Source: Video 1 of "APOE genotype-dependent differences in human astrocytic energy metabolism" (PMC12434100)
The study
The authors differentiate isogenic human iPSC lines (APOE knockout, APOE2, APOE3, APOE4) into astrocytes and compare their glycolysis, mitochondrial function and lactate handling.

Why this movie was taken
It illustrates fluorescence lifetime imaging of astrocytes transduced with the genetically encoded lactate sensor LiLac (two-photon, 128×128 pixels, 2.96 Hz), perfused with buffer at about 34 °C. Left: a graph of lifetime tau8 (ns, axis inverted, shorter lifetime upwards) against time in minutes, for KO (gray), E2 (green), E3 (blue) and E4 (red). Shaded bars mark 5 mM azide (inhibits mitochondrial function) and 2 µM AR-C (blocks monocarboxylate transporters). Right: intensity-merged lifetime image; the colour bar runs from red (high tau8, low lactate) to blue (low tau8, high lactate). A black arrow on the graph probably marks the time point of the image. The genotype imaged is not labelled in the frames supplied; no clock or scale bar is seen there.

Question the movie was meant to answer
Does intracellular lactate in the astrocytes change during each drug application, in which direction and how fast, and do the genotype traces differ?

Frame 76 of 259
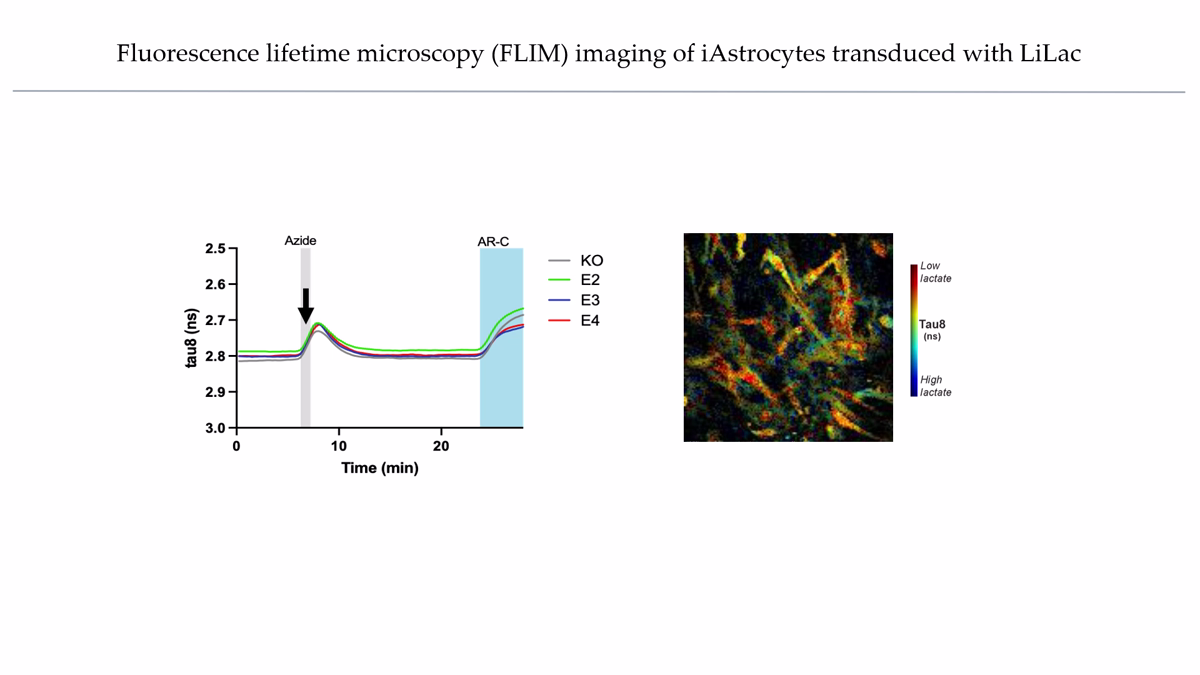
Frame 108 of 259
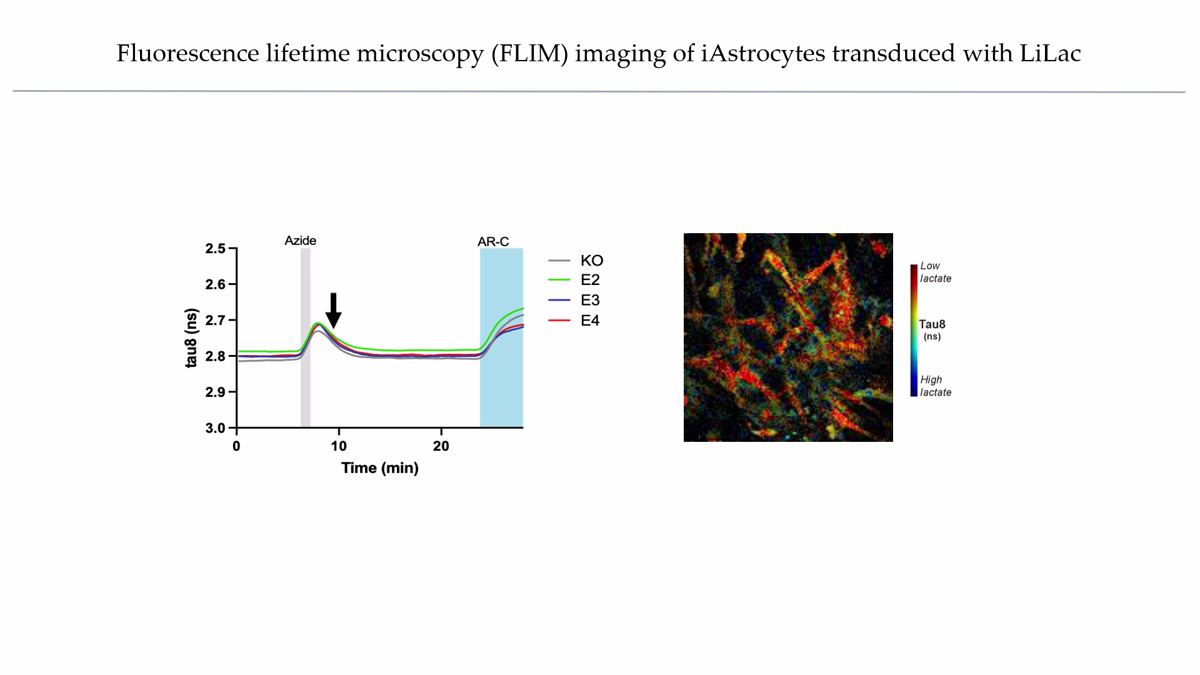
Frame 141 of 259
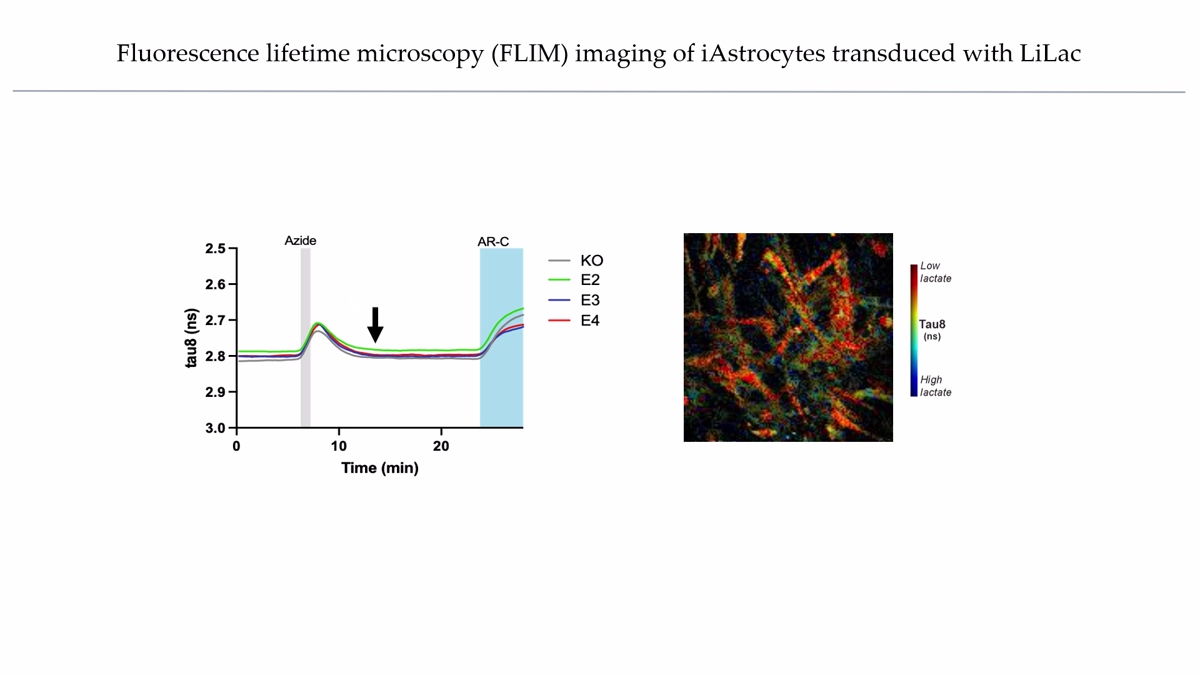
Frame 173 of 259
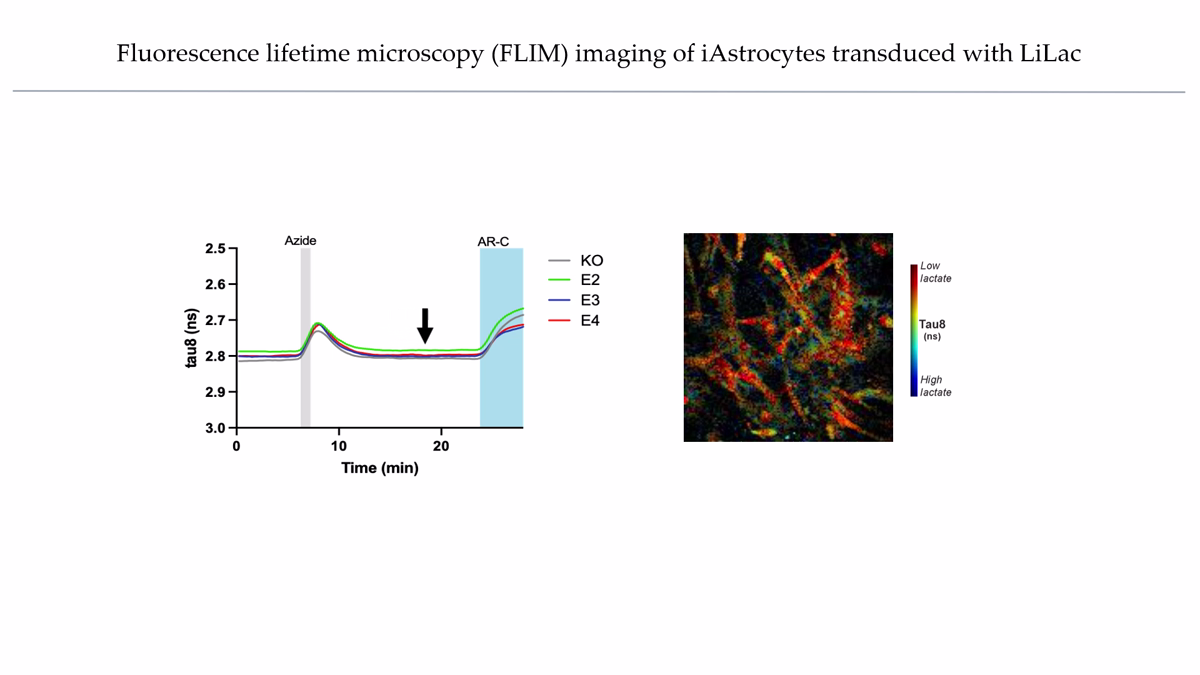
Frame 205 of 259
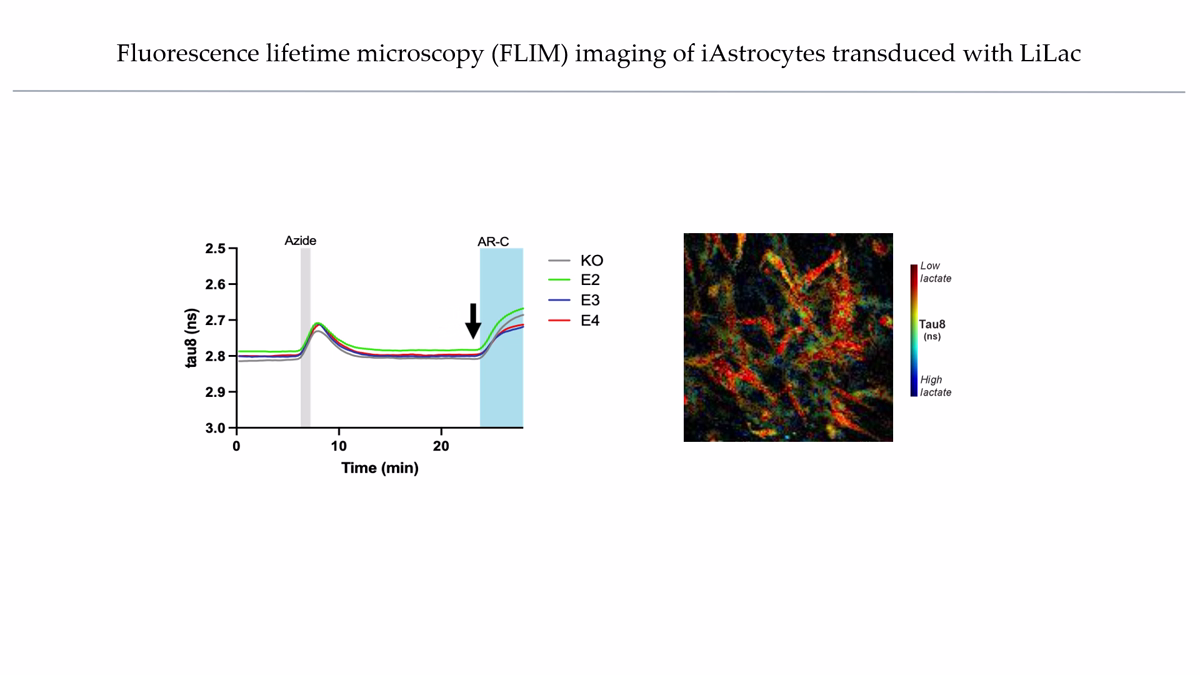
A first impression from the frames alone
Azide-responsive astrocytes keep low lactate when AR-C is applied. Seen: these structures shift toward mid-scale under azide and recover, but stay near the long-lifetime end through frames 221-258 while the central and vertical processes shift. Their azide response rules out a dead sensor. Inference: they may oxidise nearly all their pyruvate at rest, so there is little export to block. They could instead export through a carrier that AR-C spares (MCT4 if the compound is AR-C155858), or be net lactate importers. The importer idea is the least expected: block would then leave lactate flat or lower it. It would also make this culture a mixture of lactate producers and users.

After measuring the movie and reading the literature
Some astrocytes accumulate little lactate when export is blocked
In one dish of human astrocytes, a minority of cells raise their lactate more when mitochondria are poisoned than when an export blocker is applied, while more of their neighbours do the reverse; the cause is untested, and a weak response to the blocker is already the published pattern for ordinary astrocytes.

What cannot be tested comes first: there is no second movie, no transporter stain, no MCT4 block and no perfused dye, so the mechanism stays open.

The reader saw astrocytes that shift under azide, recover, then stay red when lactate export is blocked. Colour turned back into lifetime-scale position confirms a contrast, but narrower than stated. Of 99 patches that respond to azide, 21 respond less to AR-C, in 10 connected groups; only 5 are clearly below half, and 11 are flat. Patches are pieces of cells. Among hand-drawn regions, 6 of 19 azide responders respond less to AR-C, and only the rounded edge cell is clearly below half (azide 0.125, AR-C 0.020). The V arm and lower bands do rise under AR-C, to about 15-40% of the central process. The right part of the lower band barely differs between drugs. The opposite pattern is commoner: 52 of 126 patches.

The contrast repeats. Patches chosen on half the frames keep it in the other half in 10 of 15 and 10 of 17 cases. Drift is at most half a pixel, and sham steps in the regions reach at most 0.017. The red end of the scale hides some of the rise. AR-C timing varies with x (r 0.35), so some delivery delay is possible, although adjacent cells with opposite responses argue against it as the cause. Azide was a brief pulse, so amplitudes are not like for like; slopes agree in direction but their ranges nearly touch.

After block, lactate should climb at the rate it was leaving by the blocked carriers. Weak responders thus probably export little through MCT1/2, either making little lactate or using MCT4, which this compound, AR-C155858, spares. Import is conceivable with 1 mM lactate in the buffer. It is refuted for the V arm, which gains lactate. One patch of 126 falls, slightly, and it lies in the lower-left band, so import is unsupported rather than excluded there.

This is close to known biology. The nearest paper opened, PMC3582500, found astrocytes strong to azide and weak to transporter block, index about 0.07; the review PMC3605549 plots both rates by cell. What remains new is side-by-side variation in human iPSC astrocytes. The source paper states only that astrocytes predominantly produce lactate, while Figure 3C shows mixed cells and Supplementary Fig. 2 varied measurements.

Commitment: real within-dish variation in blockable export, about 65%.

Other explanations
1. Little lactate made because pyruvate is oxidised: for, larger azide than AR-C rise; no direct test; about 40%.
2. Export through MCT4: for, compound is AR-C155858, which spares MCT4; against, it blocked 87% of lactate uptake in cultured astrocytes; MCT4 content here unknown, and the paper text has no SLC16 or MCT4 hit; about 25%.
3. Net importers: the buffer holds 1 mM lactate and 0.1 mM pyruvate. Importers should fall on block (HEK cells in lactate without glucose). 108 of 126 patches rise, 17 are flat, 1 falls. The one that falls, -0.023±0.006 at (33,144), lies inside the named lower-left band; it is one of 126 tests and close to the sham scatter (-0.019 to 0.018). A thin process also has a small negative initial slope, -0.0037±0.0012. Import is refuted for the V arm, not supported for the band as a whole, not excluded for flat pieces; about 5%.
4. Uneven AR-C delivery: weak and strong cells are neighbours. But half-rise time in 62 strong patches ranges over frames 216-231 and correlates with x (r 0.35; y -0.08), and AR-C size correlates weakly with x (0.24). A delay is possible; it does not explain adjacent opposites; about 10%.
5. Display ceiling: 20-30% of pixels in the V arm and lower-left band sit at the red end, understating small rises. The lower quartile gives the same counts (19 patches AR-C below azide, 49 above), yet the right part of the lower band rises 0.106 on it instead of 0.061. Contributes.
6. Unresponsive sensor: excluded for named cells by azide; open for 7 of 126 patches flat to both.
7. pH or sensor nonlinearity: not tested.

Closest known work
Nearest: PMC3582500 (opened). Same azide then MCT-block protocol in single cells with a lactate sensor; strong azide and weak MCT-block responses in astrocytes; direction separates producer from consumer; notes that AR-C155858 spares MCT4. Left as new: human iPSC astrocytes, and weak and strong AR-C responders side by side within one dish.
PMC3605549 (opened): review of the same data, both rates plotted cell by cell, cells coloured by Warburg index.
PMC4357239 (search abstract only): AR-C155858 inhibits MCT1 and MCT2, not MCT4.
PMC12436996 (search abstract only): hypothalamic and cortical mouse astrocytes differ in glycolytic phenotype; population comparison.

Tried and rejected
Azide window of frames 83-97 missed the image peak; redone with 75-83. The count of 12 of 96 patches with AR-C below half of azide ignored error; with error allowed it is 5 of 99, so the claim was narrowed to AR-C smaller than azide. Earlier statement that import is refuted for the lower bands was withdrawn after locating the one falling patch there. Earlier statement of 5-20 s.e. and a sixth to a third was corrected to 7-20 and 15-40%. Two cell classes not claimed: the patch histogram has two humps but patches of one cell are not independent (neighbour r 0.83).

